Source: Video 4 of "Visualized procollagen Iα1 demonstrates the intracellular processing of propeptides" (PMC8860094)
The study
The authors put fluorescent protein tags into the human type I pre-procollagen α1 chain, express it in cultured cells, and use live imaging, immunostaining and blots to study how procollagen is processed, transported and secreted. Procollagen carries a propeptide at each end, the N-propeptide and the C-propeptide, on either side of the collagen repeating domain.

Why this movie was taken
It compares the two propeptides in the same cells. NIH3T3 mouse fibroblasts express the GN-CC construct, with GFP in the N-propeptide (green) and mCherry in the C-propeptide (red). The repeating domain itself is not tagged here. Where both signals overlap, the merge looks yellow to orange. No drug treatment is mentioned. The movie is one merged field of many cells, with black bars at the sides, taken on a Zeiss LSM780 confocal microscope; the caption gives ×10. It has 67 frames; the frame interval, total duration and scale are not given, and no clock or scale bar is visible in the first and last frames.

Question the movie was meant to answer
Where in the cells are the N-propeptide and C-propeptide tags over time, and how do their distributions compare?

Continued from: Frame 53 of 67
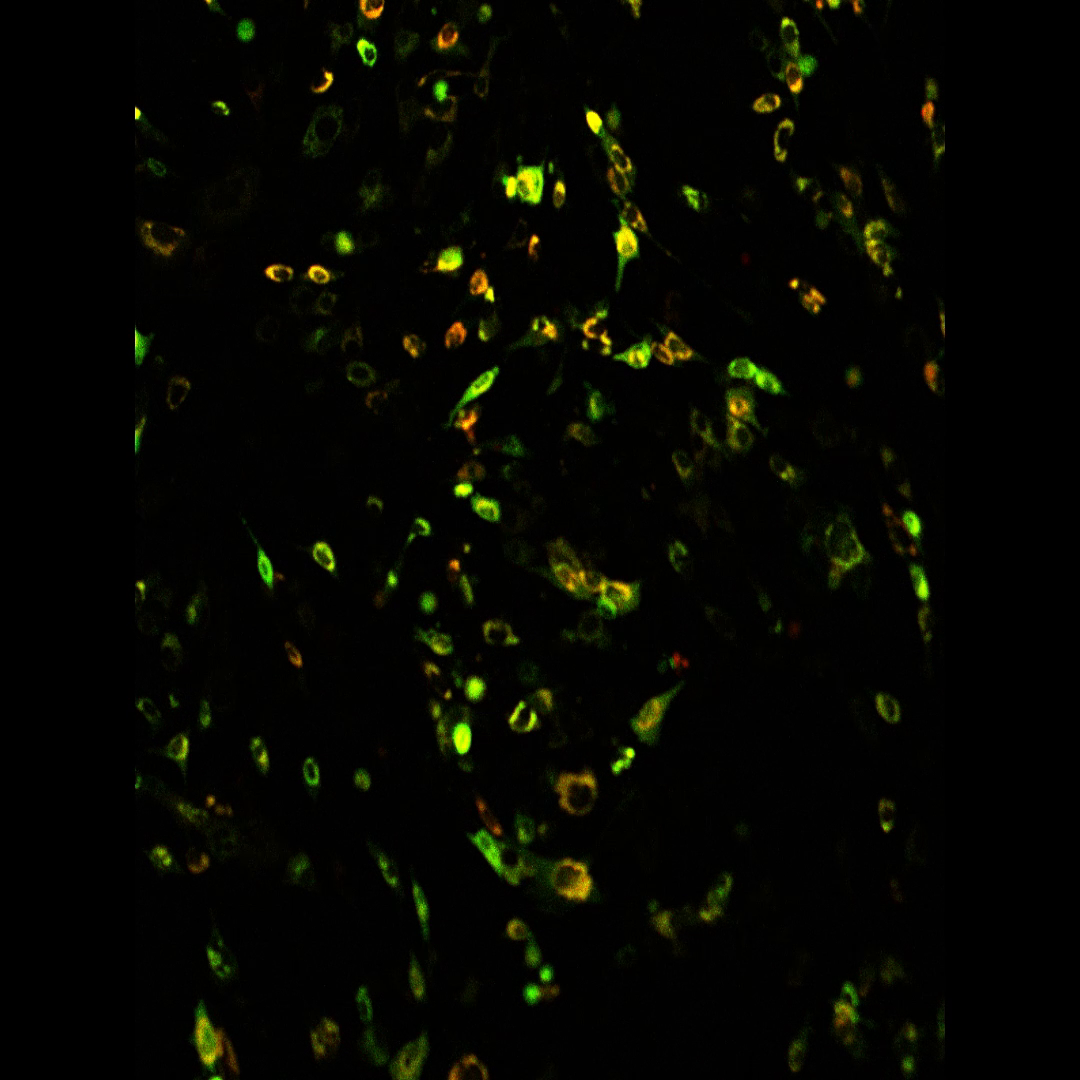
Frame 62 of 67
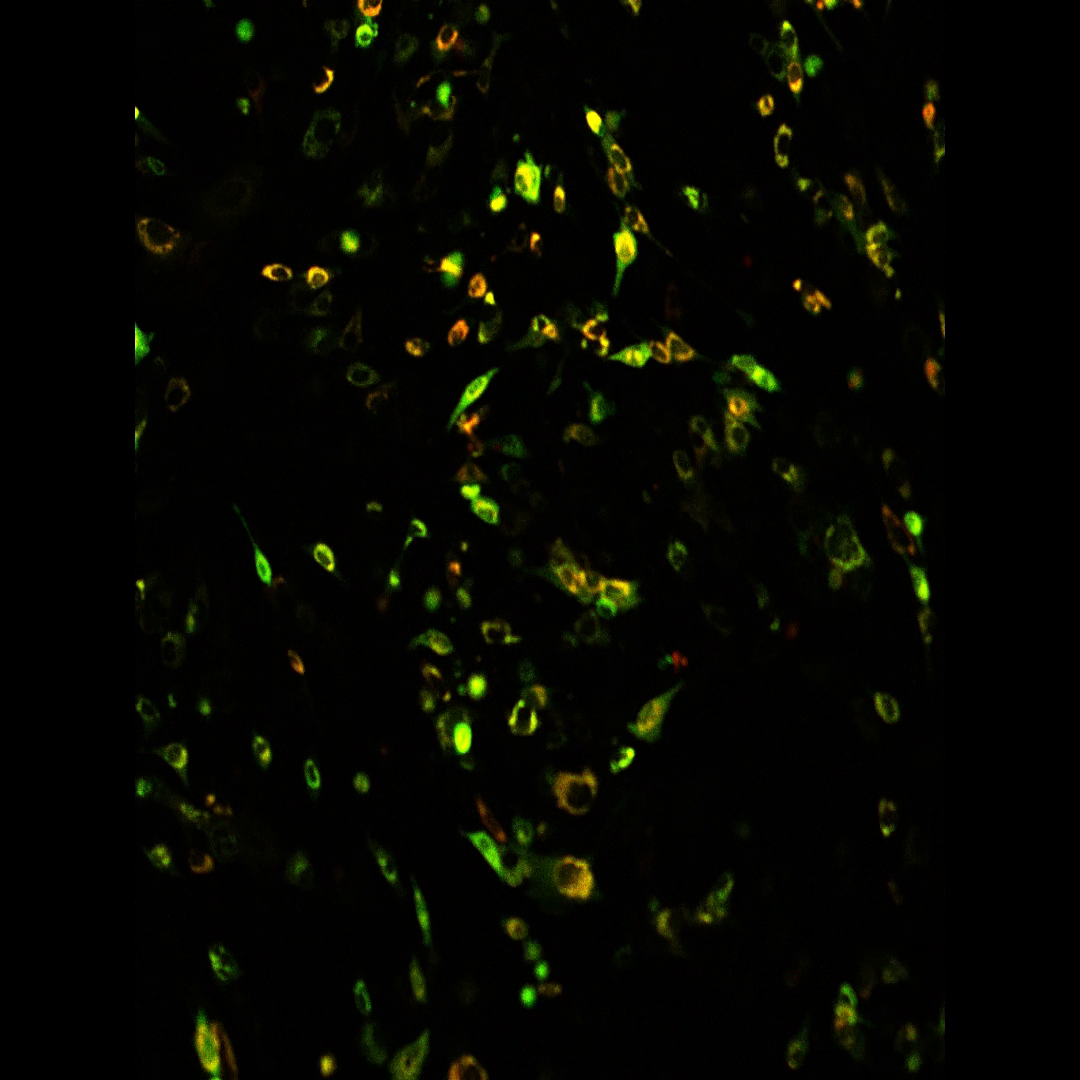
The fibroblasts continue to detach, contract and re-extend one by one, still without a population-wide change in the two propeptide pools. In the upper centre, the newly compacted cell separates from the polygonal cell and holds its bright, overlapping signal. Near the bottom left, a broad cell carrying both tags also shrinks into a small bright body between frames 56 and 59. Adhesion loss or early death could explain these contractions. The body that contracted in the central cluster moves back against its ringed partner without fragmenting, so death there remains only a possibility.

Extension continues too: right of centre, an N-propeptide-rich cell grows a pointed end marked mainly by N-propeptide tag.

The cell that rounded up earlier, to the right of the upper-left cluster, reorganises its pools. Strong tag overlap, until now gathered at one side of the cell, forms a band across it by frames 60–61, with dim N-propeptide-dominated lobes on both sides. This could be gathered ER–Golgi in a turning, rounded cell, or a compact cell overlapping a blurred one above or below it. No cleft or pair of daughter cells shows a division.

The large spread cell keeps its perinuclear C-propeptide ring, and no labelled extracellular fibres appear.

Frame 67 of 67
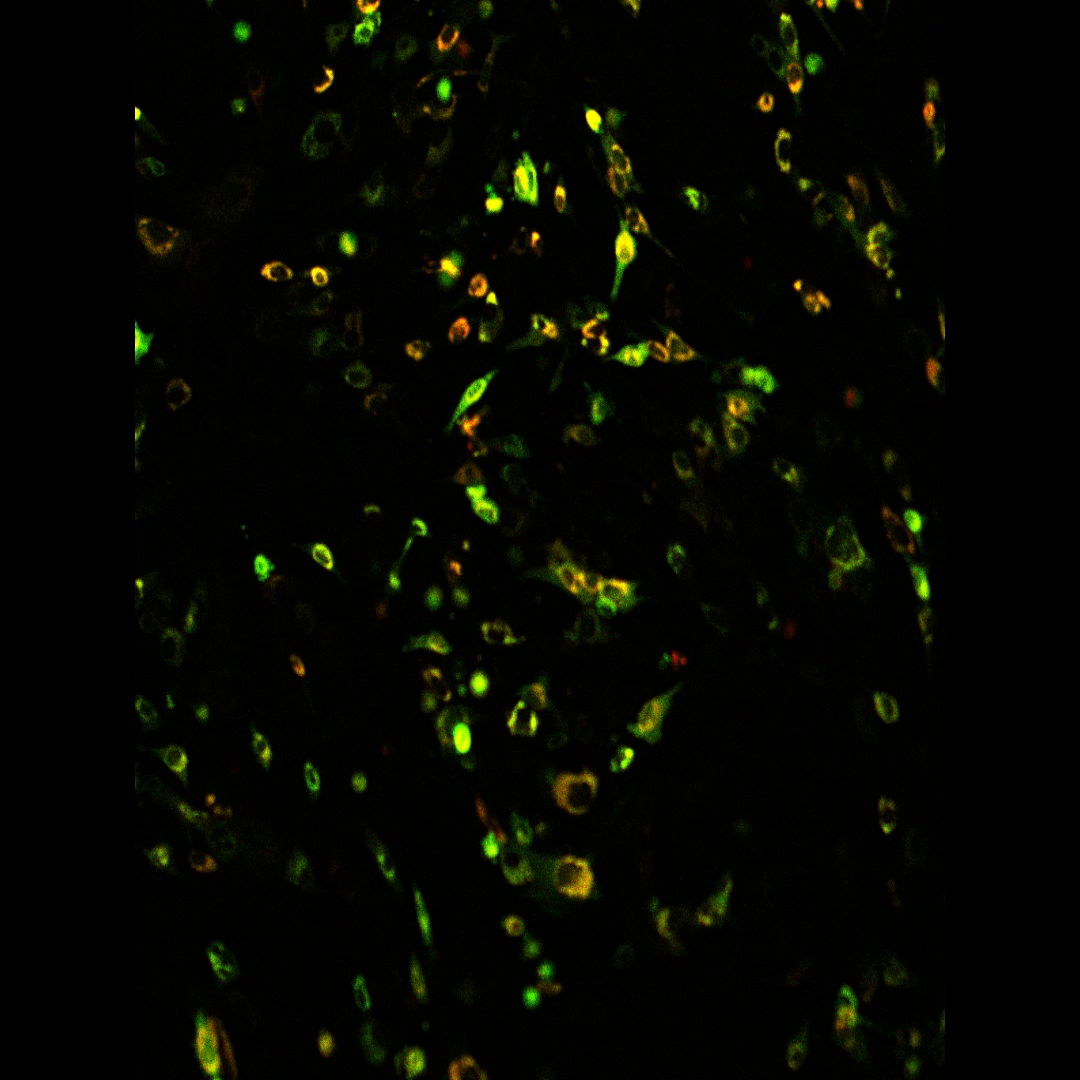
The fibroblasts end the movie with more abrupt contractions, and one isolated rounded body in the upper right parts its two tags. Over frames 64–67 its N-propeptide signal falls by about half while its C-propeptide signal hardly changes. The C-propeptide tag is left as a compact core with dim N-propeptide tag beside it. The two tags in this body are therefore not behaving as one pool. Leakage of separated N-propeptide tag, its degradation, or GFP dimming in acid could each explain the loss, and cell death could underlie any of them.

The N-propeptide-rich cell beside the large spread cell keeps its tapered form through frame 64, then shortens into an oval and a small bright body by frame 66. It uncovers a separate ringed cell that had lain against it. At left, another N-propeptide-rich cell sheds small blebs and loses its long tail by the last frame. A broad cell near the bottom also compacts, with a small body beside it. Adhesion release under actomyosin tension could explain the collapse, but the blebbing makes early death a real alternative.

The first two contracting cells stay N-propeptide-dominant when packed thicker. The C-to-N ratio is about 0.42 before collapse and 0.43 at frame 65 in the first, and steady near 0.35 in the second, so thin cytoplasm alone is unlikely to hide their C-propeptide tag. Unequal maturation or stability could still do so.

Most other cells keep their arrangement: tags overlap mainly near nuclei, while N-propeptide tag often dominates outer cytoplasm and processes. No labelled extracellular fibres appear.

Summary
The fibroblasts make procollagen in the ER and pass it through the Golgi. These compartments probably hold the perinuclear pool where the N- and C-propeptide tags overlap. That pool is present from frame 1 and persists to frame 67, with no obvious cargo wave. Total signal rises modestly: N-propeptide tag by about 8% by frame 19 and then level, C-propeptide tag by about 20% by frame 37. Each cell largely keeps its own tag balance: in 116 cells followed throughout, the C-to-N ratios at start and end correlate at 0.94, with a median rise near 10%. Slow mCherry maturation, changing focus or real accumulation could cause that drift. Turnover rate cannot be read because elapsed time is unknown.

In many spread cells, N-propeptide tag dominates outer cytoplasm and processes while C-propeptide tag stays nearer the nucleus. Cells extend, retract and shift throughout, and extensions carry mainly N-propeptide tag (frames 19–28, 37–46, 53–62). Some cells contract abruptly from the first interval to the last, one round cell nearly vanishes between frames 13 and 14, and blebs appear on a contracting cell at frames 66–67. The large spread cell low in the field keeps its C-propeptide-rich ring. Its visible outer N-propeptide zone loses about a quarter of its area, much of it by frame 19, partly because a ringed neighbour spreads over it. No labelled extracellular fibres or clear secretion events appear.

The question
The movie answers this partly. Both tags are intracellular and overlap mainly around nuclei, but their distributions differ: N-propeptide tag often reaches farther out, C-propeptide tag is more perinuclear, and some bodies contain almost only one tag. In the large spread cell the C-to-N ratio is about threefold lower in the outer cytoplasm than in the ring. Weak C-propeptide signal may remain there, though bleed-through could supply part of it.

This fits partly separate propeptide fates, and intracellular removal of the N-propeptide is known from other cells (PMC8103548). It does not prove cleavage, because mCherry maturation, GFP dimming in acid, tag stability and detection limits could also separate the signals. In the paper's companion movie of the Gr-CC construct, where the GFP is probably in the repeating domain, a long process is also GFP-dominant. GFP dominance in processes is therefore not specific to an N-propeptide tag. Organelles are unmarked, and low magnification cannot resolve carriers. Mature collagen is untagged, and released propeptides could diffuse away unseen.

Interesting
1. Touching cells keep different tag ratios, as in the upper-left cluster (frames 1–67). The observation is firm; unequal processing or degradation is a guess. Sort cells by ratio and blot both tags, with a tandem GFP–mCherry secretory control.

2. Bodies that carry almost only C-propeptide tag can persist or form. One right of centre lasts all movie but breaks into lobes beside an N-propeptide-only body; another, in the upper right, loses about half its N-propeptide tag over frames 64–67 while its C-propeptide tag holds. Lysosomes or dying cells are likely sites: GFP tags can be quenched by acid there, and mCherry resists this but can be clipped free (PMC3931630). I am confident of the selective loss and unsure of its cause. Test with LAMP1 staining, a viability dye, lysosomal neutralisation and an acid-stable tag replacing GFP.

3. Some cells collapse within a few frames yet stay N-propeptide-dominant, such as the cell beside the large spread cell (frames 64–66). The shortage of C-propeptide tag there is therefore unlikely to be only a thin-cytoplasm effect. I am sure of the collapse, less so of its cause: detachment, phototoxicity or early death. Test with caspase and membrane dyes, lower light, myosin inhibition and z-stacks.

